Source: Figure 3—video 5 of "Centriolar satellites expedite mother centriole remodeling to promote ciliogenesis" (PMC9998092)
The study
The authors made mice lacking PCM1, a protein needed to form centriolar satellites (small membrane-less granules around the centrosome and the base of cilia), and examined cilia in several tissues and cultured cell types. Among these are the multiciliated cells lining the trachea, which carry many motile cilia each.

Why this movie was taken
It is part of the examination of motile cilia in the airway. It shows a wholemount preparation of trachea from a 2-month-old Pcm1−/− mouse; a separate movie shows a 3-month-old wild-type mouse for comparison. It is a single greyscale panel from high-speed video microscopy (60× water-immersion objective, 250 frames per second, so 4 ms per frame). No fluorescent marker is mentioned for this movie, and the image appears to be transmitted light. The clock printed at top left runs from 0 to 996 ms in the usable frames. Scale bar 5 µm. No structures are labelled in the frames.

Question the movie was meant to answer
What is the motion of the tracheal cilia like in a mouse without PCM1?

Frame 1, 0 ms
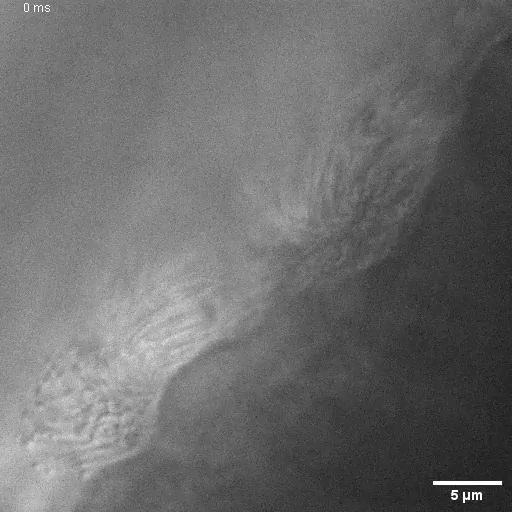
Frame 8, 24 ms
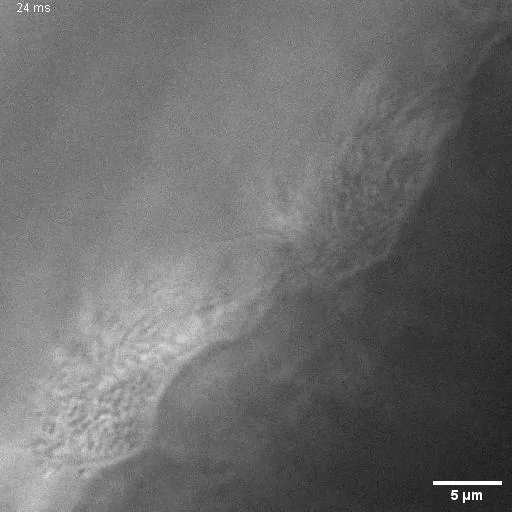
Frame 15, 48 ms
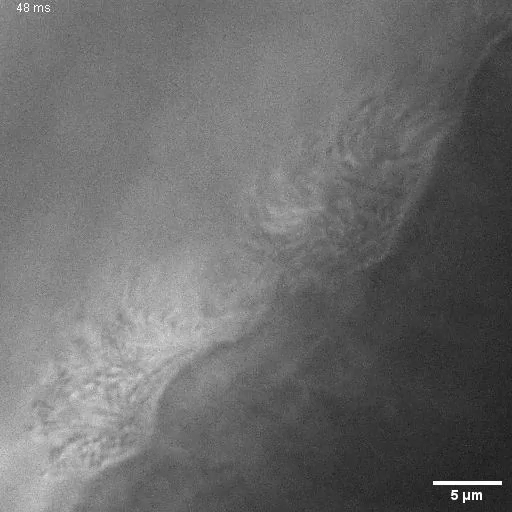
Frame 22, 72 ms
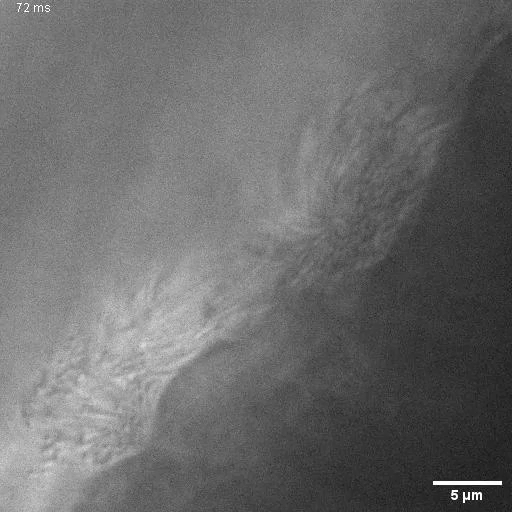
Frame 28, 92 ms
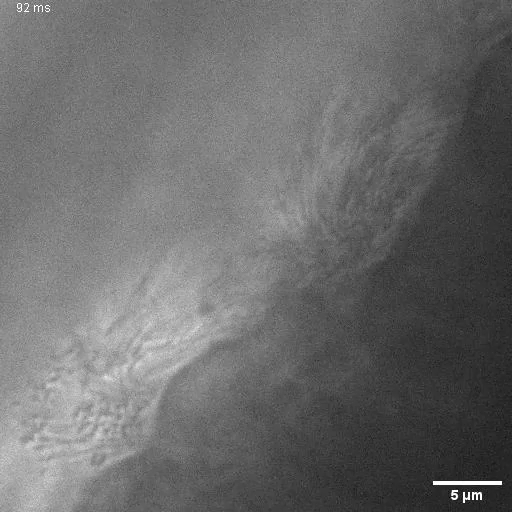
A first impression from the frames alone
Two different beat rhythms may coexist within the lowest tuft. Seen: in the kymograph, the dark pockets farther from the border recur about every 26-31 frames. By the printed clock this is about 95 ms, or 10-10.5 Hz. The bright step just above the border seems to follow a different schedule. It switches on near frames 32, 72, 110, 151, 189, 224 and 265, about every 35-41 frames, or roughly 130 ms and 7-8 Hz. The two patterns slide past each other instead of holding a fixed phase. Inference: this tuft may contain two groups of cilia with separate tempos, either two overlapping cells or two groups on one cell. Mixing them by eye would explain why the notes found an uneven 80-108 ms cycle. Cilia on one healthy multiciliated cell usually share a frequency, so a split within one cell would be notable. Overlapping cells are the simpler explanation. Step times were read by eye.

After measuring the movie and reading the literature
Neighbouring airway cilia beat at different speeds
In one movie of a windpipe from a mouse lacking PCM1, cilia a few micrometres apart in one tuft beat at about 8, 9-10.5 and 13 times per second with no detected locking over one second; they may belong to neighbouring cells, but cell borders were not marked.

Whether these rhythms belong to different cells could not be tested: nothing marks cell borders. What can be tested is whether the rhythms exist, and in this one tuft they do.

The file repeats every sixth frame; without repeats it holds 250 frames at 4 ms. Cilia next to the border switch position every 127 ms in 7 of 7 intervals between 124 and 136 ms (7.85 Hz). About 3.5 µm farther out, nine intervals average 95 ms (10.5 Hz), with a wider spread of 68-112 ms. Ten outer events fall all around the inner cycle, and a 3:4 lock was not found either. Each zone has its own harmonics. One beat seen at two phases cannot give this. With ten events, weak coupling remains possible.

"Two rhythms" is too few. The lower tuft is a patchwork of about 8, 9-10.5 and 13 Hz. It is not a random mix of cilia: of 71 neighbouring pairs of stable 1 µm tiles, only 2 are clearly and repeatedly split, and fewer than half the tiles (66 of 141) were stable enough to use. The fine map repeats only moderately between halves (correlation 0.40), and the pocket speeds up from 9.75 to 10.75 Hz while the base stays at 8.

The likeliest reading is cilia of neighbouring cells overlapping in the view along a tissue edge. Along the border, all six points before a visible notch run at 7.5-8.25 Hz; beyond it come two unreliable points, then 9.5 Hz. But a second edge, from 9.5 to 13 Hz, falls on a smooth stretch of what looks like one cell. So one edge of two fits a visible junction, and different tempos on one cell stay possible. I lowered the overlapping-cell reading to about 65%.

PCM1 loss is not shown to matter. The wild-type trachea tuft is more uniform (2 of 262 split pairs), but the mutant's upper tuft has 0 of 45, and cultured cells reverse the order: wild type 6 of 171, mutant 1 of 250 (also). Each condition is one field.

The paper reports normal tracheal frequency, scored by eye, one value per cell. The 7.85 Hz zone lies below the mutant cells plotted there, as read by eye. No figure opened maps rhythm within a tuft. Cell-sized frequency patches with local synchrony are already described in zebrafish. What is left is one unlabelled mouse example, and a practical caution that a single number counted by eye can hide several tempos.

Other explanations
1. Groups on one cell with different tempos, about 25-30%. For: the 9.5/13 Hz edge on a smooth rim without a visible junction; 2 of 71 adjacent 1 µm pairs reproducibly split; 6 of 171 in wild-type mTEC. Against: 69 of 71 neighbours not split; no cell outline to count within; cilia overlap in projection.
2. Loss of coordination caused by PCM1 loss, under 5%. For: split pairs 2 of 71 here against 2 of 262 in wild-type trachea; median frequency difference at 3-4 µm is 0.75 Hz here, 0 in wild type. Against: upper Pcm1-/- tuft 0 of 45; mTEC reversed, wild type 6 of 171 and mutant 1 of 250, medians at 2-3 µm 0.75 and 0.25 Hz. One field per condition, different viewing angles. No genotype claim possible.
3. One rhythm at different phases, or harmonics, under 1%: about 8 against 10 cycles in the same second, sliding phase, own harmonics.
4. Repeated frames or compression, under 1%: repeats removed; both rhythms occur in the same frames.
5. One drifting frequency, under 2%: the pocket does drift (9.75 to 10.75 Hz), but the base stays at 8.0 Hz in both halves.

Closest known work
Nearest: PMC9940908 (opened in part). Zebrafish nose and adult brain: beat frequency is heterogeneous, organised in stable patches, and a single cell's rate fits its own patch better than the rest of the carpet. Same: FFT maps, patches, only local synchrony. Differs: zebrafish, wild type, larger and longer recordings, cells identified. What is left as new is only one mouse tracheal example with unmarked cells.
PMC6467870 (opened in part): human airway cultures, coordination over a finite, mucus-dependent length; no within-tuft split in passages read.
PMC10394421 (opened in part): frequency mapping method for airway cultures.
PMC12566158 (opened in part): mouse trachea imaging method; nothing on within-cell spread in passages returned.
PMC9998092 (source, opened): one rate per cell.
Searches 14, 15, 19, 20, 22-25 and 30 returned no paper whose title or opening reports different tempos within one airway cell or PCM1 loss causing it; this is not proof of absence.

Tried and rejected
Full-resolution FFT ran out of memory; redone at half resolution. A plain peak map mixed fundamentals and harmonics; replaced by fundamental plus second harmonic. Single-trace peaks at pocket95 and base95 were unstable and not used; threshold intervals were used instead. A genotype effect was rejected because mTEC goes the other way and the upper mutant tuft has 0 of 45 split pairs. The idea that every frequency edge is a visible cell edge failed: 1 of 2 border edges matches. A ~6 Hz patch near (130,410) was not credible. A random cilium-by-cilium mix of tempos is not supported: 69 of 71 adjacent tiles were not split.

